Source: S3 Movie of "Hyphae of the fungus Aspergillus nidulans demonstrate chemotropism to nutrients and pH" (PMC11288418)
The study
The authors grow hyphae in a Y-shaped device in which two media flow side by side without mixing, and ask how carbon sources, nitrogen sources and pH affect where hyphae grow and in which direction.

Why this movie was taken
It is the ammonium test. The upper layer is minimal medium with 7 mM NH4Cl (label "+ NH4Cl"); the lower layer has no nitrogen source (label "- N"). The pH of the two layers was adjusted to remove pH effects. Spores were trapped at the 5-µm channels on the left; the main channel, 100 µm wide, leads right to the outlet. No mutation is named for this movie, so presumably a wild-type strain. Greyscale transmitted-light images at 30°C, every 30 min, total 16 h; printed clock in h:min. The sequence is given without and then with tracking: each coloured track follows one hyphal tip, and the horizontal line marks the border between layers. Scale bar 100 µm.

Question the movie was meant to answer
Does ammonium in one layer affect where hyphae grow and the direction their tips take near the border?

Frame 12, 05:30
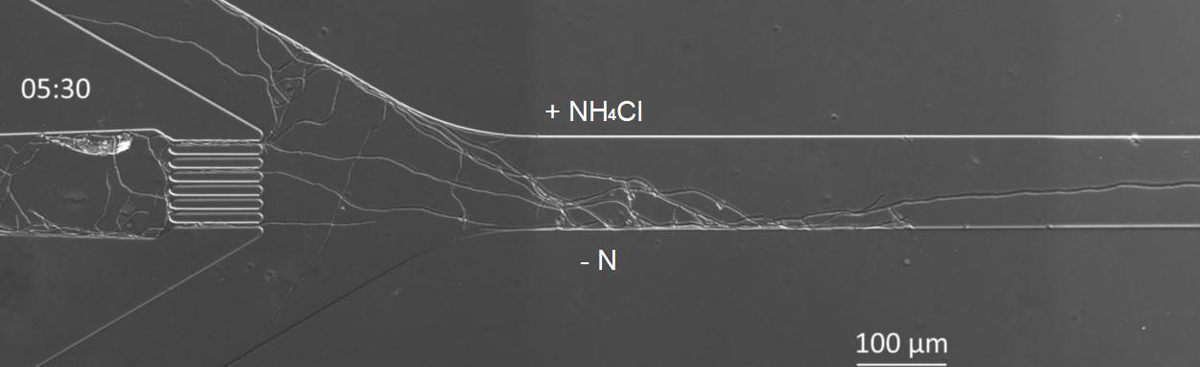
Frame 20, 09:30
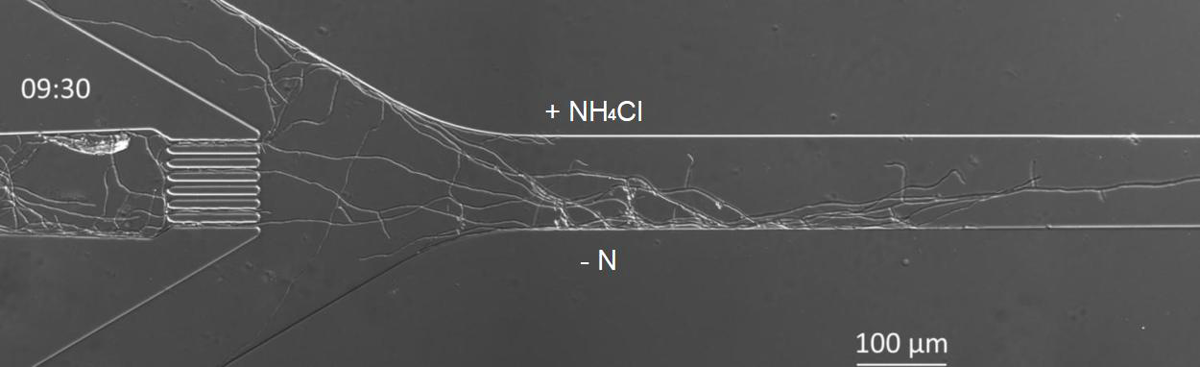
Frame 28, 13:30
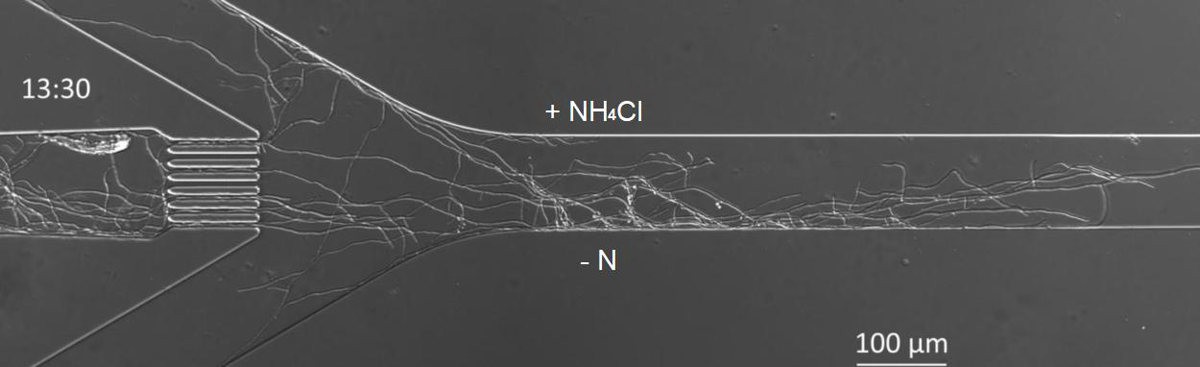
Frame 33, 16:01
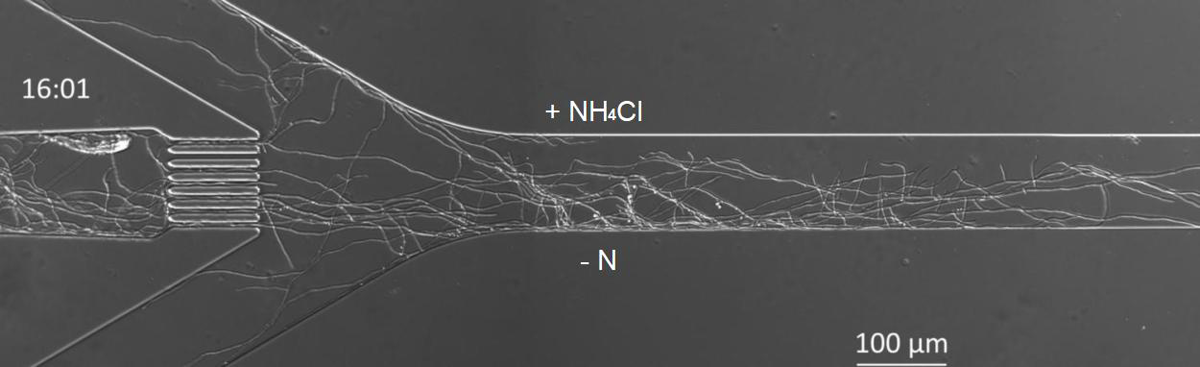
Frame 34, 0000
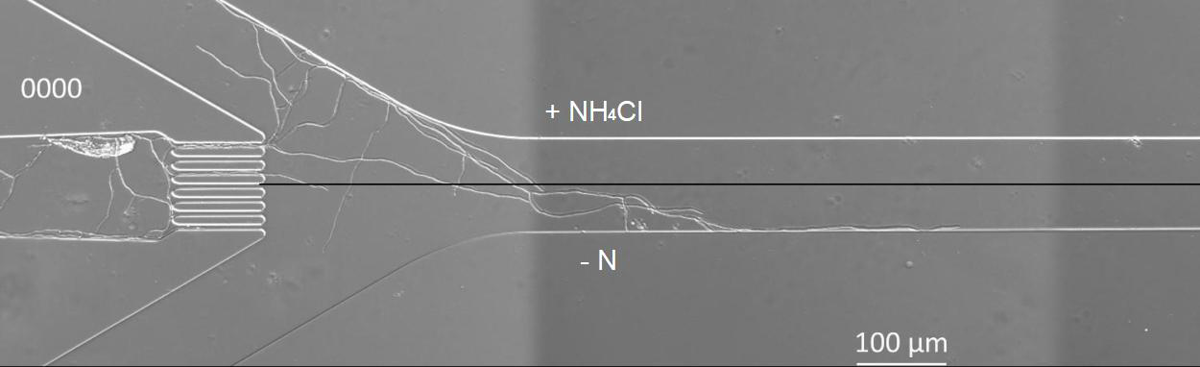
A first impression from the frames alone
A second branch-on-wall contact coincides with another lift of the finished leader. Seen: at 10:30 the side branch is straight and its tip has almost reached the nitrogen-free wall. By 11:30 it has met the wall, bowed downstream and curled along the wall. Over the same hour the leader at the branch base and beyond moves a further 5-10 µm toward ammonium, while tube upstream near the arrested branch shifts little. This repeats, at another place and time, the lever suspected at 02:00 and 04:30-05:30, and the bow fits a strut loaded in compression. Inference: a branch that grows against a wall can jack its parent across the channel and into different medium, so growth force on one branch changes the nutrient position of another part of the mycelium. Flow drag could also bow the branch, and tension from the unseen distal leader could cause the lift.

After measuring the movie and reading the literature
A growing fungal branch jacks up its parent
When a side branch of one fungal filament grew into the channel wall, the branch bowed and a finished stretch of its parent was displaced about 7 to 11 micrometres away from the wall, past the middle of the channel, most likely because the branch pushed it.

What cannot be settled here comes first: nobody cut the branch or stopped the flow, frames are 30 min apart, and five other movies give no clear second case. The displacement is seen; the push is inferred. The count is one clear event and one less clean event, on one leader.

A fungal hypha extends at its tip; the tube behind is finished and normally stays put. Here finished tube moves. The leader lies about 40 µm from the nitrogen-free wall. From about 09:00 it sends a branch straight at that wall, growing 11-13 µm per half hour. While the branch is free, the leader holds still to 0.7 px (frames 20-22). In the half hour when the branch meets the wall, the leader rises up to 8 px (9 µm) toward ammonium, then about 2 px more, and stays there; walls and a bead hold still across the event. Of 312 established blocks in the channel 20 move, all on this leader or its branch.

The shape is a lever: no motion upstream of x≈1036, a linear rise, and a plateau starting 20 px past the branch base. The straight branch becomes bowed. It gains 10.3 px in the contact interval, as in free growth, and about 6.4 px of that reappears as base lift. It then grows upstream along the wall, and the lift dies away. A distal pull would straighten the branch and should lift the far end most; instead the first lift falls off toward the right edge. Two opposite-side branches that touch no side wall give no lasting lift.

Between 04:30 and 05:30 a branch at x≈893 spans wall and leader as the leader swings off the wall, 39 of 214 blocks moving at 11→12 with displacement growing downstream. Its start is hidden. Against a general rule, a branch at x≈955 reaches the wall hyphae without shifting its parent by 3 px, and one at x≈674 is ambiguous. So 2 of 4 examined contacts lift clearly; perhaps only a parent free to swing is moved.

The source paper plots tips, tracks and area coverage in Fig 2 and S2 Fig, not this lift, and passages read do not mention it. Nearest known is Candida, where filaments buckle and the cell body is pushed back, or bend below the tip. A branch moving its mature parent sideways is what remains new, within a limited open-access search. Tube passes mid-channel, but altered nutrition is untested. I put the strut explanation for this event at 85%.

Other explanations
1. Distal pull or swing of the unseen leader (about 8% as sole cause). For: leader leaves the field; distal part creeps 2-3 px more after frame 23; the break is distal to the branch base. Against: at frame 23 the lift declines toward the right edge (-8.1 to -7.0 px); a pull should straighten, not bow, the branch; leader still for 1 h before contact.
2. Flow change, drag or device disturbance (about 4%). For: the bow is convex downstream and flow is on throughout. Against: 20 of 20 moved blocks are on this leader or its branch; walls and bead fixed; lift is across the flow. Drag may set the direction of bow.
3. Active bending or growth of the parent (about 2%). Against: local pivot in finished tube, timed to contact.
4. Registration, tile seam or focus artefact (<1%). Against: controls ≤0.4 px, shift persists 5 h.

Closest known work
Nearest: PMC7488538 (opened, passages): Candida albicans filaments growing into PDMS buckle, and the blastospore is pushed back against the chamber wall. Same: tip growth against resistance moves what lies behind it. Left as new: a lateral branch displacing a mature multicellular parent tube sideways about a pivot, across a two-media channel.
PMC4371639 (opened, passages): loosely held C. albicans hyphae bend sub-apically at a barrier instead of reorienting. Same: the growing filament bends when not anchored. Differs: no parent moved.
PMC12886323 (opened, passages): root hairs grow against an elastic obstacle until they buckle; same mechanics, plant cell.
PMC6613077 (opened, passages): Neurospora tips nestle along or split at PDMS walls and dent them; no parent displacement in passages read.
PMC7481688 (opened, keyword search): no match for bending, buckling or pushing.
PMC11563782, PMC8163874: seen in search only, not opened.

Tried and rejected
- Stage drift and tile mismatch: rejected by walls and bead.
- General flow pulse: rejected by field-wide matching.
- Lift before contact: rejected to 30-min resolution.
- Break exactly at branch base: not found, 20 px downstream.
- Every contact lifts the parent: rejected; x≈955 branch, no ≥3 px shift.
- Branch at x≈674: already bowed at frame 11; two blocks there shift 3 px at 10→11, but branch growth inside the blocks may cause it; ambiguous.
- 02:00 event (frames 4-5): distal part falls as proximal part rises; not counted.
- Other block shifts at 15→16 (5 px, 3 px), 16→17 (9 px) and 32→33 (3-6 px) seem from the pictures to be mostly growing branches or crossing tips mis-matched; not proved individually.
- Ridge tracking before frame 11 locked onto the wall; not used.
- Several cross-correlation values after frame 25 at x=1110-1140 lock onto crossing hyphae; not used.
- My earlier hand estimate of branch length (34, 44, 59 px) is replaced by traced values.
- Other-movie hits are largely seams, edges and unfocused frames.

